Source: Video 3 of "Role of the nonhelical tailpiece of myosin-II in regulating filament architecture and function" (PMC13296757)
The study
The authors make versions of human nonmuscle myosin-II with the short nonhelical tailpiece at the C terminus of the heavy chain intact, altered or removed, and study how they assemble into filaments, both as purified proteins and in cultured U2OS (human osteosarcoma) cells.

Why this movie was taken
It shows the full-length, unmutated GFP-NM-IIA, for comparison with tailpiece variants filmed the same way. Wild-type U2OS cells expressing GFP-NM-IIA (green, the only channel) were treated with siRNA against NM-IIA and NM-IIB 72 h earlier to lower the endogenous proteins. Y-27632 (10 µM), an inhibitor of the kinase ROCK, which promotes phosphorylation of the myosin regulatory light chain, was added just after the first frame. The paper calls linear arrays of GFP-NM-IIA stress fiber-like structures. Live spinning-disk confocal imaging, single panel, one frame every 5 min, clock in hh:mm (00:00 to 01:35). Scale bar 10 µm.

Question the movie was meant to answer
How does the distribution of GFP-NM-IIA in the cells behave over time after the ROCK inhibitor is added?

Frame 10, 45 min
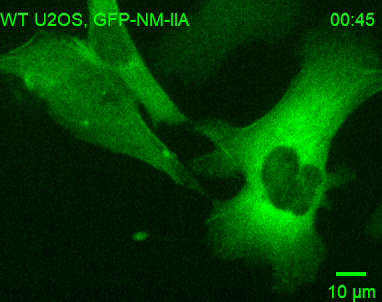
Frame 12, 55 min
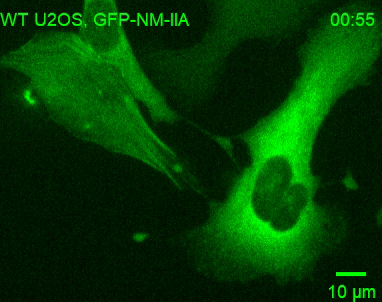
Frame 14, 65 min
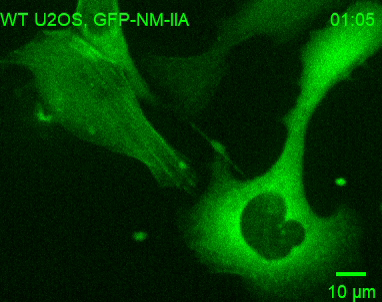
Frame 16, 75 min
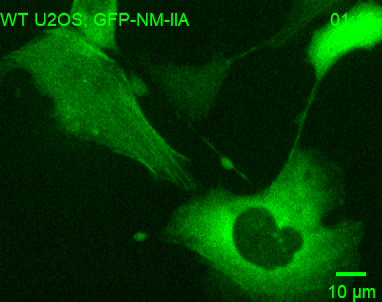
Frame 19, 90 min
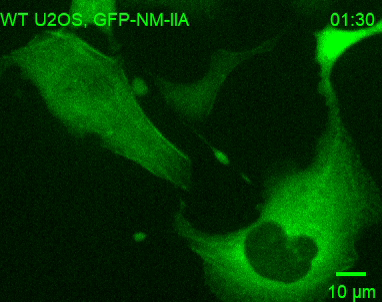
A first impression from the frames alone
Linear GFP-NM-IIA arrays regain contrast in one cell during continued ROCK inhibition. Seen: this cell becomes mostly diffuse by 10-20 min. Fine lengthwise and marginal arrays then become clearer from about 45-55 min and splay through the tail to about 75-80 min, while the large cell stays mostly diffuse. Known: MLCK and MRCK can also support light-chain phosphorylation, and peripheral fibers can resist Y-27632. Inference: a ROCK-independent myosin population survives or reassembles in a narrowing, adherent tail. This matters because intact NM-IIA is the baseline for the tailpiece variants, so cell-to-cell recovery would affect comparisons at late times.

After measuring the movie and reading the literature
Myosin cables briefly return despite ROCK inhibitor
In one of three cells in this movie, thin myosin cables that had faded under a ROCK-blocking drug came back in the cell's tail for about half an hour and then mostly faded again, a return of the kind the source paper already describes for its sister movies.

Most GFP-NM-IIA in these cells leaves stress fibre-like lines soon after Y-27632 is added. The first reader noticed that one cell, at upper left, regains lines in its tail. That is real, in 1 of 3 cells here. No z-stack, F-actin, phospho-light-chain stain or drug top-up exists for it, so what causes the return cannot be tested.

I used a detector that requires a line to be brighter than both its sides. Tail-aligned lines covered about 20% of the tail at 5 min, 10-15% at 10-30 min, 4-7% at 35-45 min and 16-20% at 50-75 min, then fell to 7-10% by 85-95 min. Mean tail brightness hardly changed, and perpendicular lines were rare. The diffuse cell body and noise-matched synthetic images gave at most about 5.6% after 10 min. The gap and return held in all 11 settings of threshold, region and angle that I tried. 

Some measurements cut the other way. The lines were not lost by 10-20 min, as the reader wrote; the gap is later. The return mostly regains the 10-30 min level rather than exceeding it. The second fading is incomplete, because a line along the upper margin persists. The tail's spot and edge are very slightly broader in the gap, although debris stays in focus, so a small local height change is not excluded. The large cell's score also drifts up late.

The best-fitting reading is local reassembly or realignment of myosin. Gathering of surviving faint filaments is the main rival: the paper's electron microscopy shows that filaments persist in drug. The reader's MLCK/MRCK idea has literature support for peripheral fibres but is untested; the authors instead favour assembly of unphosphorylated myosin.

In the other intact-myosin movie, Video 1, one dim cell of about five shows fresh lines at 75-80 min, mainly by eye; the measurement there is weak. Tailpiece-deleted cells mostly keep their lines and do not test the point.

The source paper already reports 'de novo assembly of GFP-NM-IIA-containing stress fibers at distinct locations in Y-27632-treated cells', citing Videos 1 and 2, and scores about a third of intact-myosin cells with fibres at 80 min. What it leaves out is that a cell in Video 3 does the same, peaking between the 30- and 80-min scoring points. That is a caution for scoring, from one cell, and an ordinary addition to a published observation.

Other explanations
1. Surviving sparse filaments gathered into bundles, without new assembly (about 20%). For: tail lines persist to 30 min; EM shows bipolar filaments persist in drug; the return mostly regains the 10-30 min level. Against: signal near floor at 35-45 min; within the same region limits tail area does not shrink as lines return (984 px at 35 min, 1159 at 55 min). The later 1400-1500 px values use a wider region and are not evidence.
2. Local height or focus change of the tail (about 10%). For: single plane; spot and edge widths slightly larger in the gap. Against: debris stable, differences small and overlapping.
3. Loss of drug activity (about 2%). Against: the large cell stays mostly diffuse and interior tail lines fade again by 85 min. Not tested by a top-up.
4. Display scaling, bleaching or noise: rejected.
5. MLCK/MRCK supporting the fibres: a cause compatible with the observation; literature supports kinase substitution in peripheral fibres; not tested here.

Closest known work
Nearest, opened: PMC13296757 (source paper). Same drug, construct and phenomenon (de novo GFP-NM-IIA stress fibres in Y-27632, Videos 1 and 2). Left as new: only that one cell in Video 3 (knockdown, not knockout) also does it, with a gap at 35-45 min and a peak between the 30- and 80-min scoring points.
Opened in part: PMC7415145. Its introduction says other kinases substitute for ROCK in peripheral fibres and that these are less affected by Y-27632 in fibroblasts; that is persistence, not loss and return.
Not opened (search openings only): PMC7877910, stress fibres can form without pre-existing bundles; PMC4195943, MRCK in contractility and invasion.

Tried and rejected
A zero-mean ridge filter lit up cell edges; replaced with the two-sided one. Frame-wide cell scores mixed in neighbours and retraction fragments. Perpendicular profiles showed separate peaks but the tail moves. The debris window was unreliable in frames 1-3. The first tail region was widened at frame 13; repeating with fixed limits kept the result, but the claim that tail area grew to about 1500 px was withdrawn. 'Three- to four-fold' was cut to about 3-fold. Video 1 whole-cell score too weak to carry the repeat. Eight literature searches gave no direct match for loss and return in drug.

